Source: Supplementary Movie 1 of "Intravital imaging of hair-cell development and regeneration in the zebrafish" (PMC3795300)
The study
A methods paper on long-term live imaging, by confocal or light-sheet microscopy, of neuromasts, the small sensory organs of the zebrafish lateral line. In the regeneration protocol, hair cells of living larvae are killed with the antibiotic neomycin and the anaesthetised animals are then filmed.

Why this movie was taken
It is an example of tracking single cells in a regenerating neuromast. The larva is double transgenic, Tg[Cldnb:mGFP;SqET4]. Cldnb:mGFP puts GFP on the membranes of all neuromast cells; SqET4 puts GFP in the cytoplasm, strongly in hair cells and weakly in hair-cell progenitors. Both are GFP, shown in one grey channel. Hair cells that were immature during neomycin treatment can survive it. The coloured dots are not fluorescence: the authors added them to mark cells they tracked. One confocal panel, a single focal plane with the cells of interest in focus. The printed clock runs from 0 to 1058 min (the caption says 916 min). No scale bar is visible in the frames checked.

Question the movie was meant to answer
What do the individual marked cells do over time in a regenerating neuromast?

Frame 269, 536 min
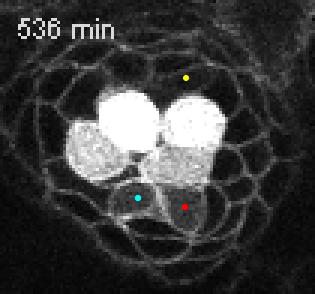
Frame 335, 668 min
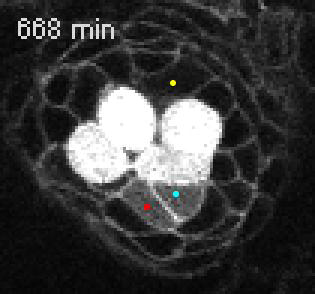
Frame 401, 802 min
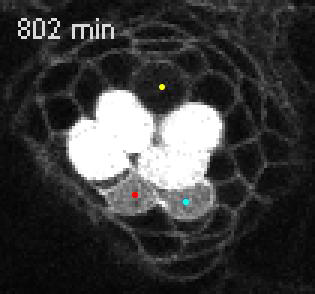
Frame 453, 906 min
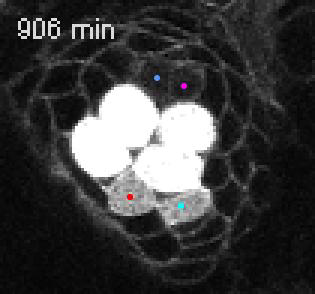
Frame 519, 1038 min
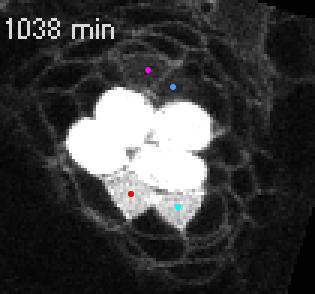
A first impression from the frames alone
Pairs born at nearly right angles end almost parallel: the second pair's extra quarter-turn may correct a misaligned birth. Estimated from the authors' dots, the first pair is born nearly parallel to the line joining the original hair cells (about 10 degrees off the image horizontal at 452 min) and ends about 15 degrees off. The second pair is born stacked, nearly perpendicular (about 85 degrees at 816 min), lies at about 15-20 degrees by 906 min and, after exchanging places, returns to about 18 degrees at 1058 min. At the end the original hair cells and the two intermediate cells also lie on roughly parallel axes. The three-quarter turn can therefore be split into an alignment step (a quarter-turn, then a pause side by side from about 878 to 926 min) and a separate half-turn inversion. Established knowledge: neuromast hair cells share one polarity axis, and sisters take opposite polarity along it. Inference: a pair may read the organ axis, or pack against the hair-cell row, before inverting. The notes invoke crowding but not a shared final axis. Two pairs, and an organ axis that is not labelled, limit confidence.

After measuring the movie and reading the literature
Newborn hair-cell pairs realign to organ axis
In one regenerating zebrafish organ, two of two marked pairs of newborn sensory cells end lying nearer the organ's main axis than across it, one tightly and one loosely; the paper states this alignment for the first pair, and a 2023 study measured it in 71 normal pairs.

What fails first: the claim that the second pair is born at a right angle is not established. For frames 407-430 a membrane test that does not use the dot angles agrees with them in 0 of 7 windows, and its own answers conflict; one strong window (412-413) favours stacking, another (409-411) does not. A 3D view, which would settle it, does not exist here.

Hair cells of the lateral line are born as sister pairs, and sisters often swap places. The first reader proposed that a misaligned pair makes an extra quarter-turn to reach the organ axis before inverting. The evidence is one neuromast and two pairs.

By dots, 2 of 2 pairs end nearer the axis than across it. Pair 1 starts at 169 degrees, turns at about 610-700 min and ends at -15 degrees, 1-7 degrees from the original hair-cell axis. Pair 2 starts at a scattered 52-84 degrees, stays at 158 +/- 5 degrees for about 44 min, swings past 290 degrees, swings back by 45 degrees and ends at 330 +/- 6 degrees, 14-22 degrees from that axis. From frame 432 on, membranes agree with the dots within 20 degrees in 13 of 13 windows, so the near-axis pause and later inversion are real cell movement. Image rotation is only 0-2 degrees between key frames.

Measurements against a tight shared axis: membranes put pair 2 at the end 35-50 degrees off horizontal, the first reader's 18 degrees is essentially the last frame, and the movie stops soon after the swing back. Against a special pause: the same pair also dwelt near 52-77 and 285-290 degrees. The intermediate cells' axis could not be measured. On pair 1 the membrane test worked in 4 of 9 windows, within 30 degrees.

The shared axis is in the source: the Figure 2 legend says inversion realigns the lower pair along the planar polarity axis, drawn as a horizontal arrow. The figure stops at 916 min, before pair 2 inverts. The general result is published: PMC10259515 found, in 71 wild-type pairs, all initial angles narrowing to final angles near the anteroposterior axis, with wobbling and rare double inversions. PMC7806267 describes the motion as Rock and Roll.

Left as new is one pair that may turn more than 180 degrees with a stop near the axis. Given the uncertain start and dot jumps, I give it 8 per cent. Movie 2 cannot test it. Whether cells read polarity or pack against neighbours is untested.

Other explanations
1. The first part of pair 2's quarter-turn comes from sisters stacked in depth, a single plane and loose dots. 0.45, compatible with the best explanation. For: 0 of 7 membrane windows match the dots before frame 432, cleft-lying dot. Against: window 412-413 gives 70-75 deg, favouring stacking across the axis, and the turn from about 105-125 to 155-165 deg in frames 432-454 is seen in both membranes and dots.
2. Passive packing against the hair-cell row. 0.25. For: 2 of 2 pairs abut the row. Against: PMC10259515 finds pair movement uncorrelated with the surrounding epithelium. The row and the organ axis coincide here, so it is untested.
3. Chance. About 0.06 for two random axes within 15 and 30 deg of horizontal, limits set after seeing the data; higher if the membrane value of 35-50 deg is used for pair 2.
4. A distinct 'align, pause, invert' programme. 0.1. For: 1 of 1 off-axis pair held 158 +/- 5 deg for about 44 min, supported by membranes. Against: the same pair also dwelt at 52-77 and at 285-290 deg (twice), so pausing is not special to the axis; pair 1 cannot test it.
5. Image rotation: rejected, 0-2 deg between key frames.

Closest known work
NEAREST: PMC10259515 (Development 2023; long passages opened). Same: pair angle against the anteroposterior axis; in 71 wild-type pairs initial angles span the full spectrum and final angles are below 50 or above 150 deg; rotation is proposed to buffer initial variability; wobbling, overshoot and rare double inversions or reversals are reported; emx2 and notch1a mutants are tested. Different: turns up to 180 deg by the shortest route in one main phase. Left as new: only a possible stop near the axis within a turn larger than 180 deg, in 1 pair.
PMC7806267 (eLife 2020; opened): Rock and Roll; 57% of 67 wild-type pairs roll, 3% roll back. Different: horizontal is defined by the pair's own division axis.
Mirkovic 2012 and Wibowo 2011: cited by these papers, not returned by searches, not opened.

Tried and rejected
Whole-frame rotation as the cause (0-2 deg between key frames). Repeated frames: none. Birth plane from frame averages, kymographs and profiles and from a membrane line search: inconclusive, with windows pointing both ways. Pausing specific to the axis: not specific. Axis of the two intermediate cells: segmentation failed, no result. Sister births in Movie 2: unresolved.

